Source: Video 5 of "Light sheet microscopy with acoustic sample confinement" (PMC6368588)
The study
The authors hold small aquatic animals in place with ultrasound instead of embedding them in gel, and image them by light sheet fluorescence microscopy. In zebrafish larvae they film the heart before, during and after adding drugs that affect cardiovascular function.

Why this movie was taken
It shows the motion analysis applied to the heart of one larva (2 days post-fertilisation in the main experiments), kept in low-dose tricaine anaesthetic. The line (mbp:GFP) carries a cmlc2:GFP reporter expressed in the heart; GFP is shown in grey. Each image is a projection integrated through depth by the camera. Red arrows are velocity vectors: the local 2D displacement between consecutive frames, estimated by optical flow. Single panel, with atrium and ventricle unlabelled. Heart sequences were recorded at 20 frames per second for 15 s; the playback speed and the drug condition of this movie are not stated. No clock or scale bar is visible in the frames supplied.

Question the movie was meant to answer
How do different regions of the heart move during the beat, in which directions, and when?

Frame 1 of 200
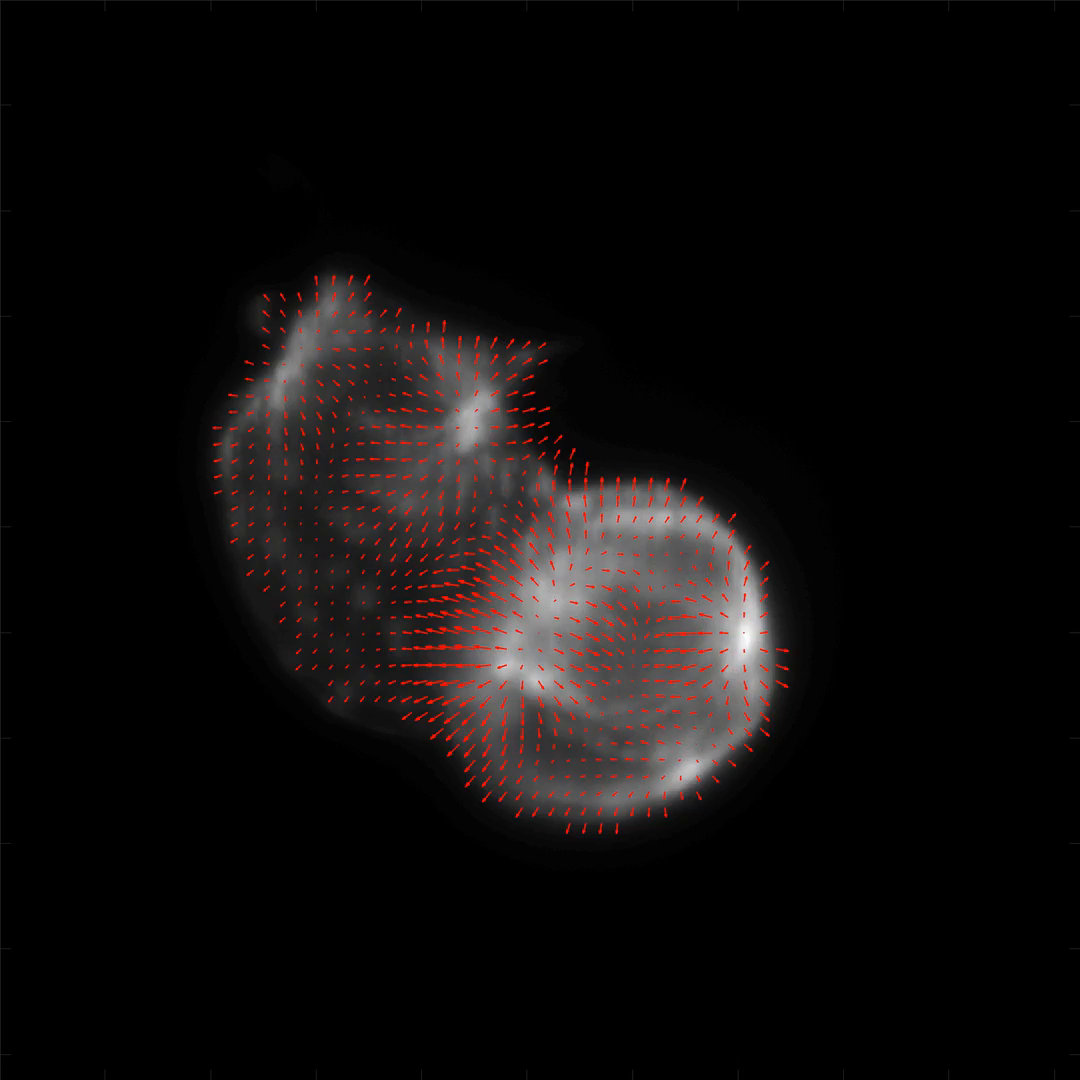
This is the two-chambered heart of a zebrafish larva, seen through its muscle: cmlc2:GFP labels cardiomyocytes, while blood and endocardium are unlabelled. The large, dim, thin-walled sac is probably the atrium, and the brighter, compact chamber beside it the ventricle, whose denser muscle gives more signal; the atrioventricular canal should lie where they meet. In the normal zebrafish heart, pacemaker cells at the venous inflow start each beat. Excitation crosses the atrium, is delayed at the canal, then spreads through the ventricle, so atrial contraction fills the ventricle before it ejects into the outflow tract. The motion analysis asks where and when each wall moves in that sequence, in a heart under low-dose tricaine, a sodium-channel blocker that in 2-day embryos can weaken wall motion before it slows the rate (PMC2291041).

At this moment the atrium is probably already contracting: its concave wall is drawn in toward the lumen with a dense, bright spot of crowded muscle, and a second bright patch marks a dent in the flank near the pole far from the ventricle. The ventricle's muscle forms a rounded shell around a dimmer interior, and the vectors around its outer edge point outward, which fits a chamber that is filling. One frame cannot prove this. The vectors also diverge from bright muscle in both chambers, pointing outward along the atrium's indented wall and inward across the ventricular interior, and optical flow turns brightness changes in a depth projection into apparent displacement.

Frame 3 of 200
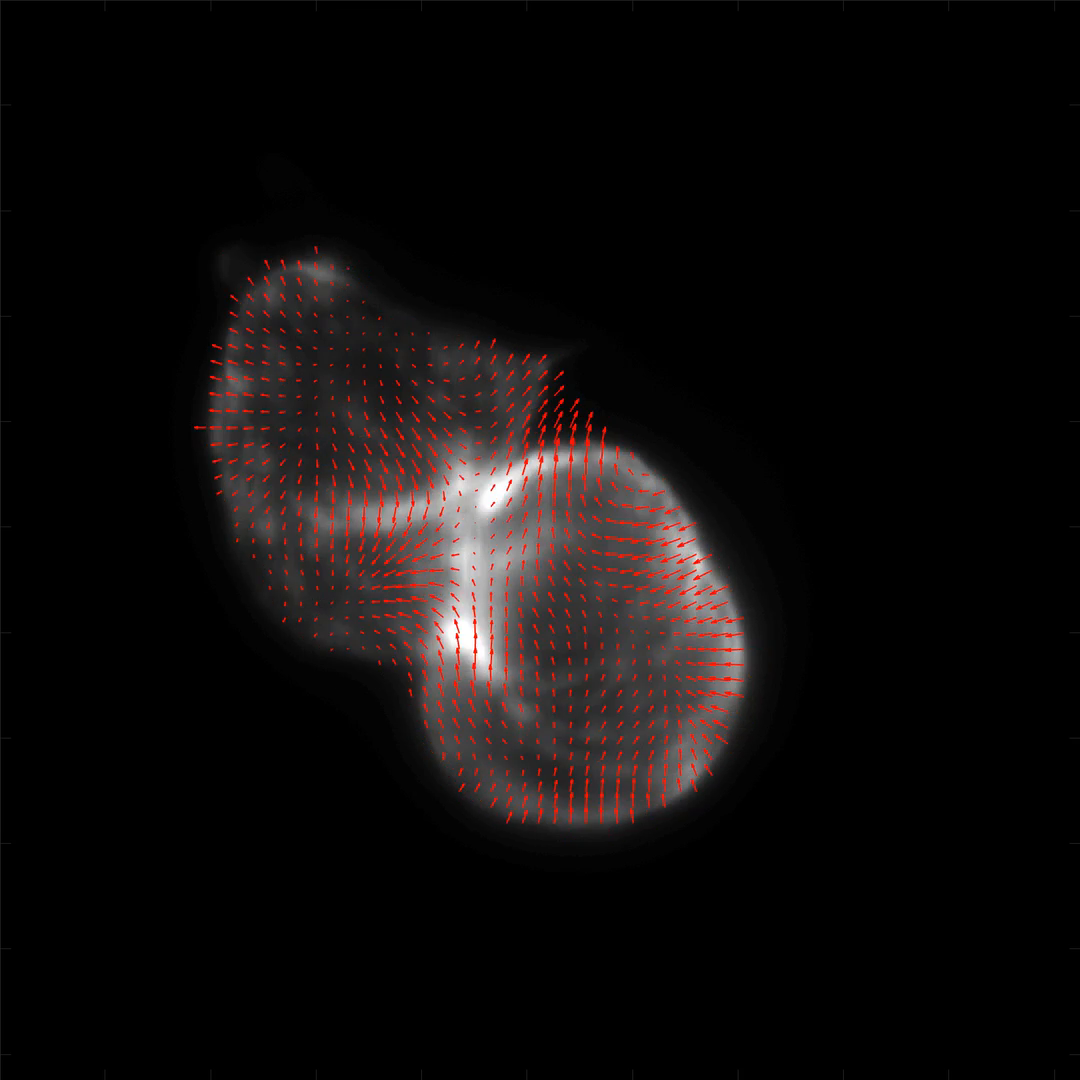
The ventricle completes its filling: it enlarges and lengthens, its muscle spreads into a thinner shell and its interior dims, as expected when unlabelled blood enters and stretches the wall. Nearly all the remaining lengthening between shoulder and apex comes in the first of these two steps. The outward vectors at the start therefore do fit a ventricle already filling, beside an atrium already contracting.

Atrial contraction is probably driving blood across, and it looks like a wave. The bright fold in the concave wall moves toward the canal and becomes a narrow band there, while the pole and flank far from the ventricle spring outward again. Meanwhile the atrium's lower margin withdraws, though displacement by the swelling ventricle could explain part of this. The muscle at the junction sharpens into a bright line with two dense ends, probably the atrioventricular canal ring seen edge-on.

The ventricle expands unevenly. Its shoulder and canal side move outward, but its far outer wall moves toward the canal throughout, and by the end the apex does too. This is mainly a whole-chamber shift near full volume, not clear evidence of ejection.

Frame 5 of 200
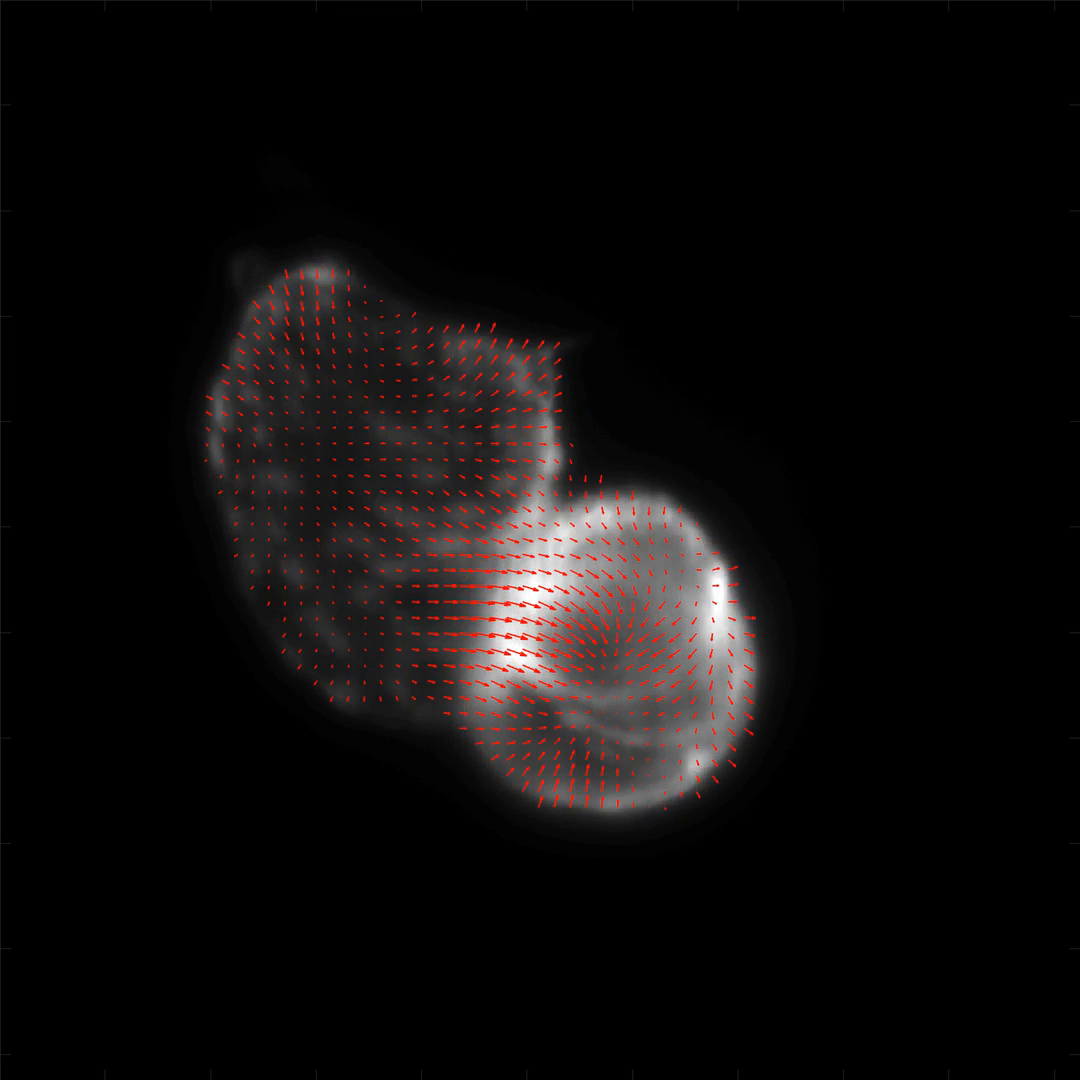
The ventricle is now in systole and the atrium is refilling. The ventricle becomes smaller and brighter as its labelled muscle crowds into a thicker shell, and the vectors converge inside it. Blood is unlabelled, so ejection into the outflow tract is inferred. If each movie frame is one recorded frame, this took about 0.1 s.

Shortening is uneven. The canal side travels farthest, the shoulder reverses from outward to inward, and the apex rises a little, while the far outer wall shifts slightly outward. The ventricle therefore draws the canal into itself, much like atrioventricular-plane motion in mammalian hearts.

The atrium expands into the space left behind, and the bright band along its contracted wall fades as that wall probably unfolds and thins. Venous inflow into relaxing muscle should drive this, perhaps helped by the canal's pull. The opposite phases of the two chambers strengthen the earlier reading that atrial contraction was filling the ventricle.

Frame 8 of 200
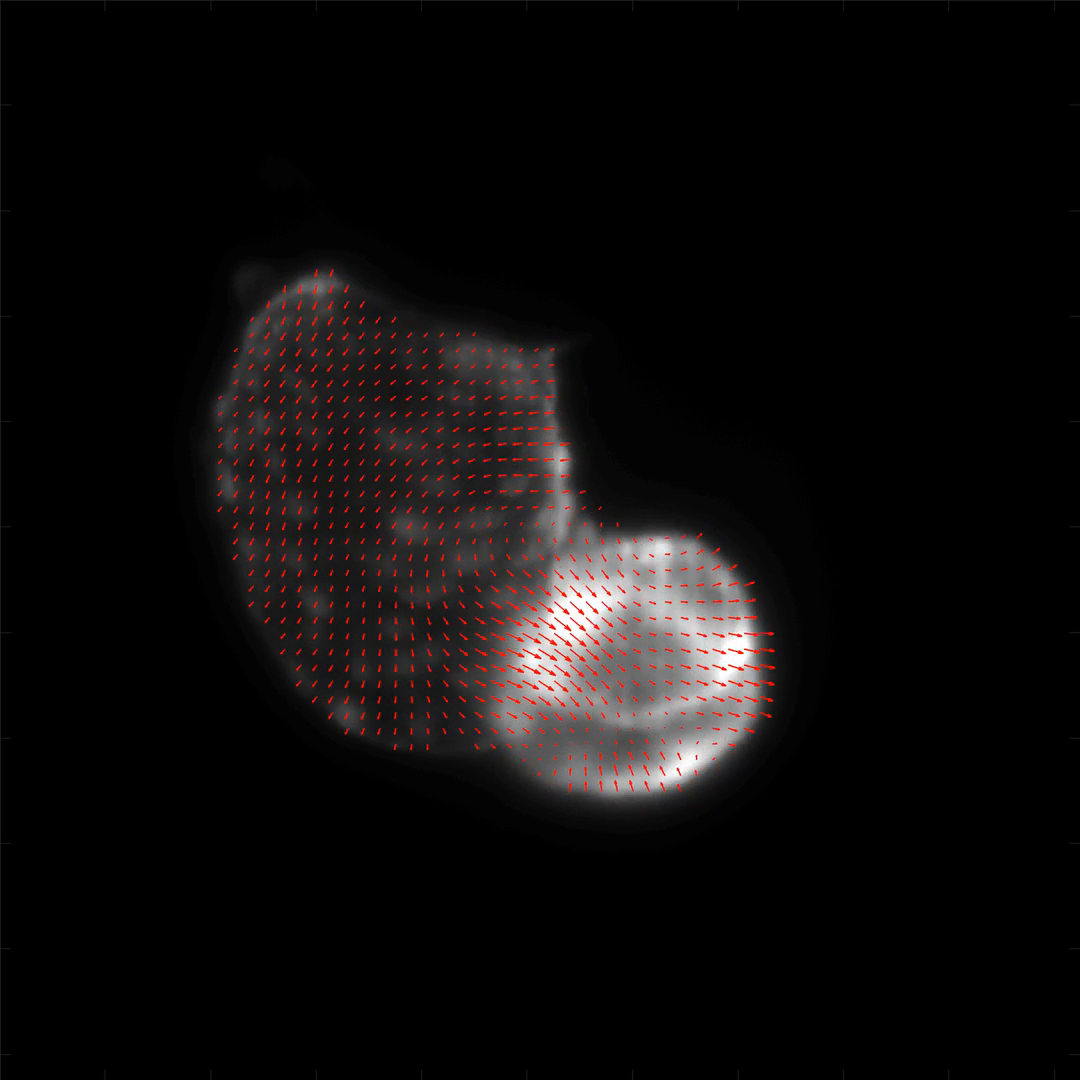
The ventricle carries ejection through to late systole, and the atrium fills in step with it. The ventricle shortens mostly between shoulder and apex: the shoulder drops, the apex rises slightly, and the canal side keeps moving inward. The chamber ends smaller and rounder, with a brighter interior, as contracted muscle crowds into a thicker shell over less unlabelled blood.

The vectors converge inside the ventricle until just before the end. The outer wall then moves outward while the canal side still moves inward, so much of the last motion is the chamber shifting sideways. Contraction is probably finishing, perhaps with local relaxation or recoil at the outer wall, but global refilling is not yet visible.

The atrium's lower margin advances into the space the ventricle leaves, while its upper wall follows downward a little. Venous inflow probably drives this, aided by the canal's descent. Atrial vectors reorganise at the end, away from the earlier flow toward the ventricle, but the chamber remains broad and thin-walled, so its next contraction is not established.

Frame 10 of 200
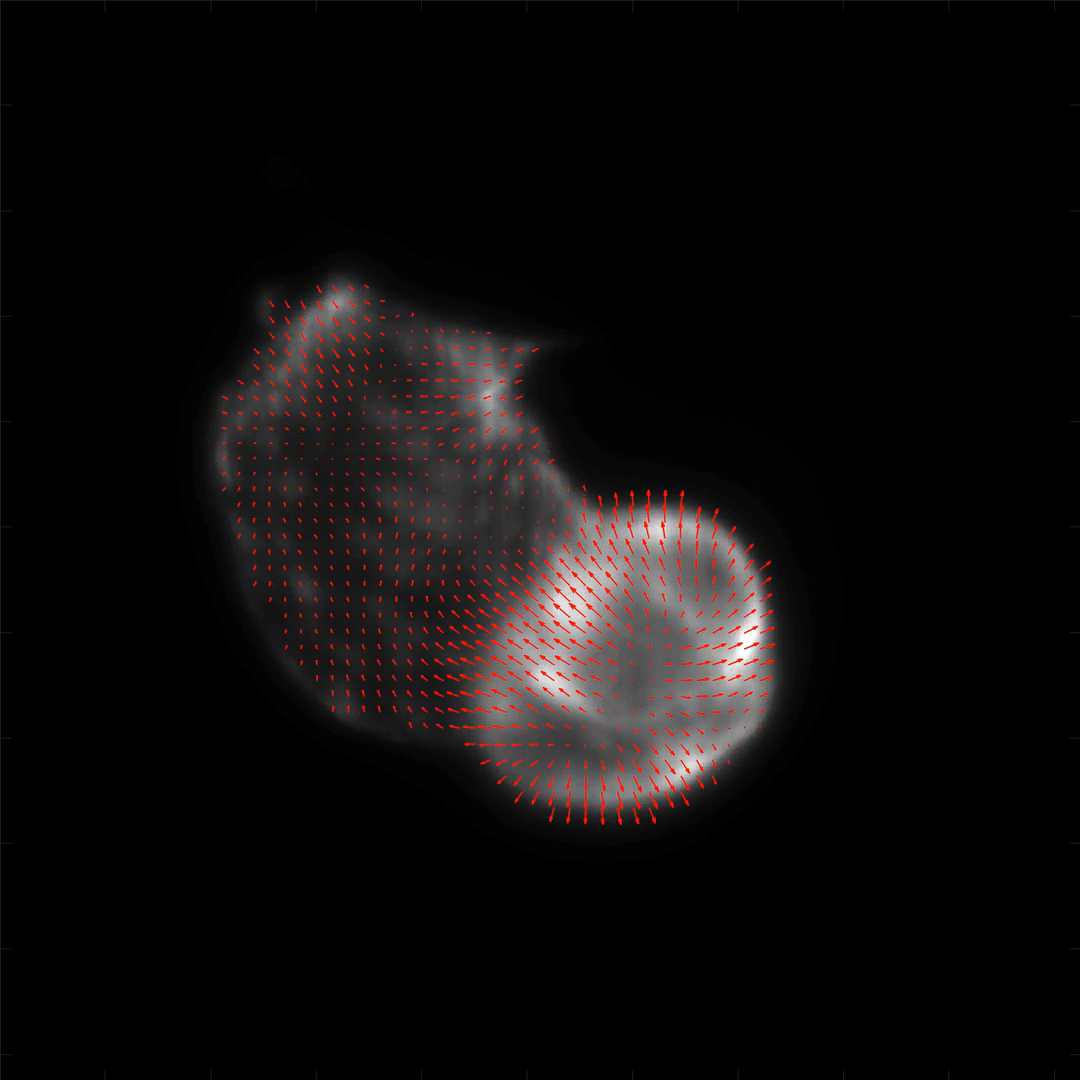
The ventricle passes from systole into diastole, and the atrium begins its next contraction. Ventricular relaxation is staggered: the shoulder and apex move outward first while much of the canal side is still travelling inward, then the canal side reverses toward the atrium and the vectors diverge all round the chamber. The ventricle enlarges and its muscle dims as unlabelled blood presumably enters and stretches it.

The first expansion is small, and the atrium's concave wall starts to draw in during that same step. Relaxation and recoil may begin filling before the atrial kick, but at this frame rate the two cannot be put in order. By the end the atrium is drawing in at the pole far from the ventricle and along its concave side, where the wall buckles inward and brightens; the lower part of the opposite wall barely moves. The arrows understate this fold, a displacement too large for smooth optical flow. Contraction starting far from the canal fits a wave from the venous inflow, though the inflow is not identified here.

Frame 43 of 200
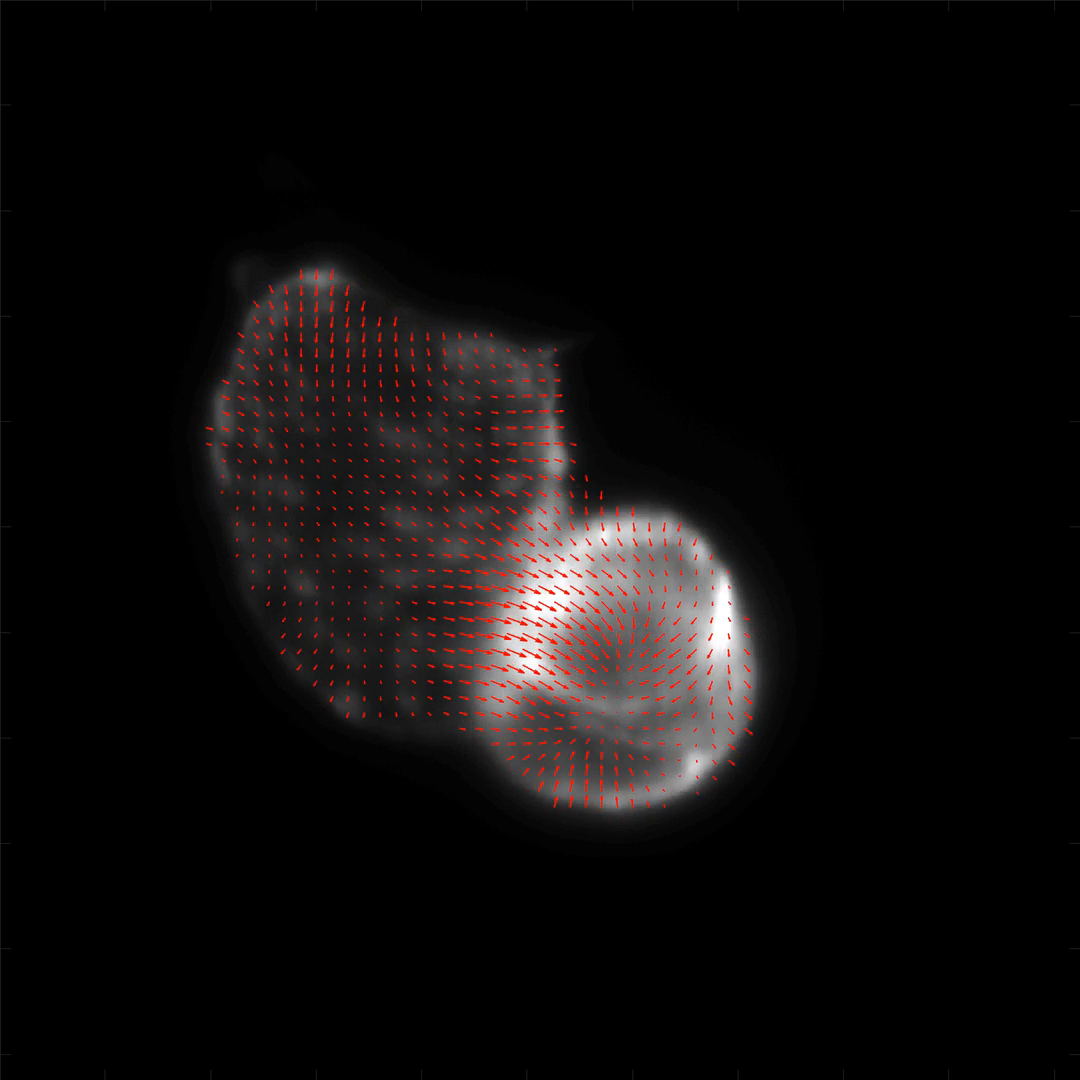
The heart keeps a steady rhythm, with one ventricular contraction for each atrial one, and the difference from the last note is phase: the ventricle is now in mid-systole and the atrium is refilling. The most recent beat returns nearly the same chamber shapes after nine frames. At 20 frames per second that is about 0.45 s, or roughly 130 beats per minute if no frames were dropped. That gives no sign of atrioventricular block. It is near the 141 ± 14 reported for unanaesthetised 2-day embryos at 22 °C (PMC2291041), so strong slowing by tricaine is unlikely, but with no baseline or temperature for this larva milder effects cannot be excluded.

Ventricular filling takes about three to four frames, coinciding with atrial infolding, while ejection takes about five. The atrium's bright fold fades as the ventricle begins to shrink.

The uneven wall motion repeats. The far outer wall moves toward the canal in the second half of filling, while the canal side advances into the atrium, and both drift back the other way through ejection. The two walls thus share a swing, on which the canal side's much larger travel is superimposed. At 48 hours, zebrafish ventricular excitation spreads from the canal toward the outflow tract (PMC2430899), so this shared motion probably reflects the canal being pulled by the atrium and the ventricle swinging as a whole, rather than the order of muscle activation.

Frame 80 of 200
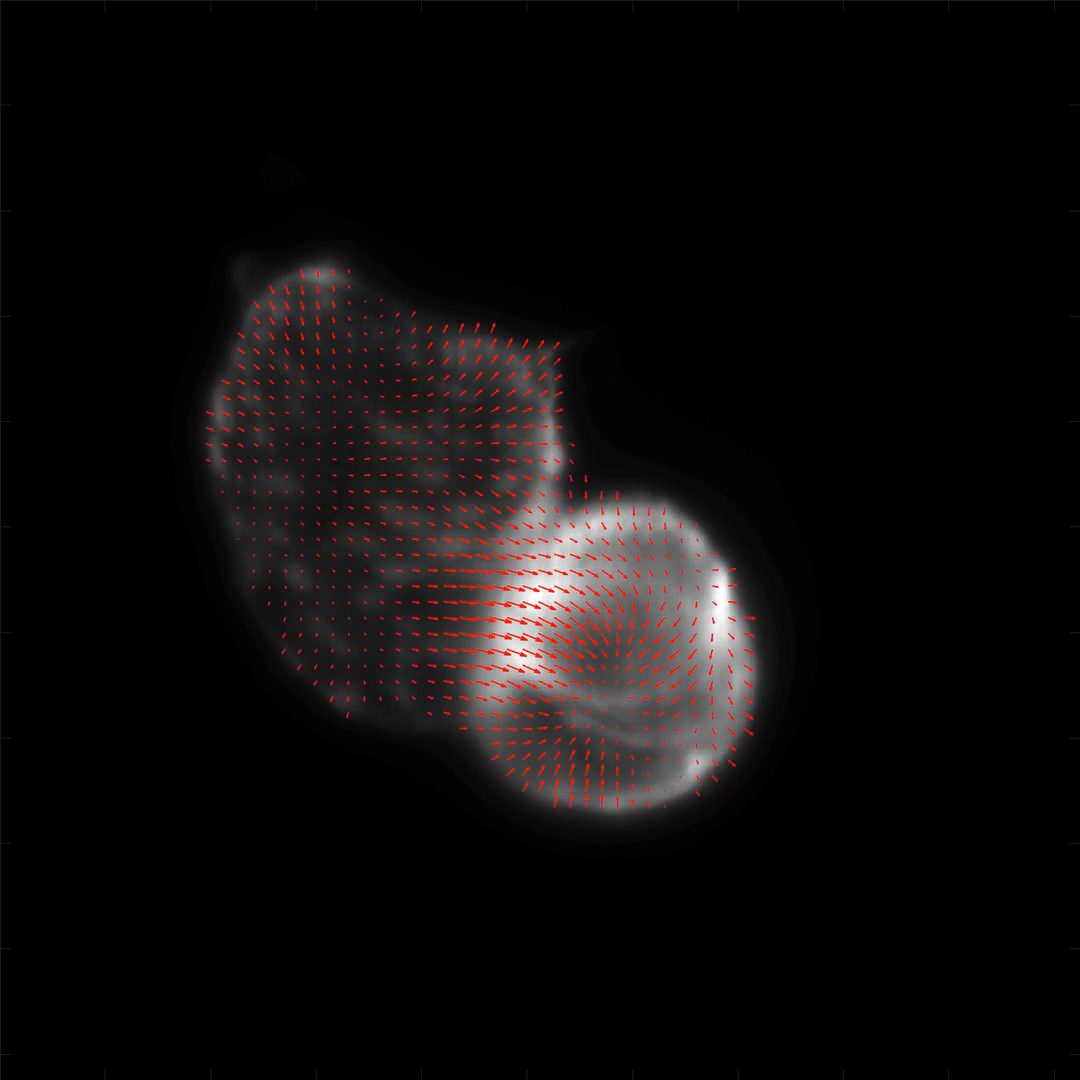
The heart holds its rhythm, with no visible change in chamber size, contraction pattern or atrioventricular order over about four beats. Ventricle and atrium return to nearly the frame 43 shapes 28 frames later, which fits three beats of about 9.3 frames each. At 20 frames per second that is roughly 0.47 s, or just under 130 beats per minute, so it refines the earlier nine-frame estimate. Such close repetition suggests regular pacemaker firing and conduction, although delays shorter than one frame would be missed.

Now the ventricle is slightly earlier in ejection than at frame 43, with its shoulder higher and its muscle less crowded. This small offset shows how the atrium refills: its upper wall beside the canal is still moving outward, whereas at frame 43 it was moving toward the ventricle. That wall probably finishes unfolding under venous inflow before the descending canal draws it along. The vectors therefore mix active contraction with passive stretch and traction.

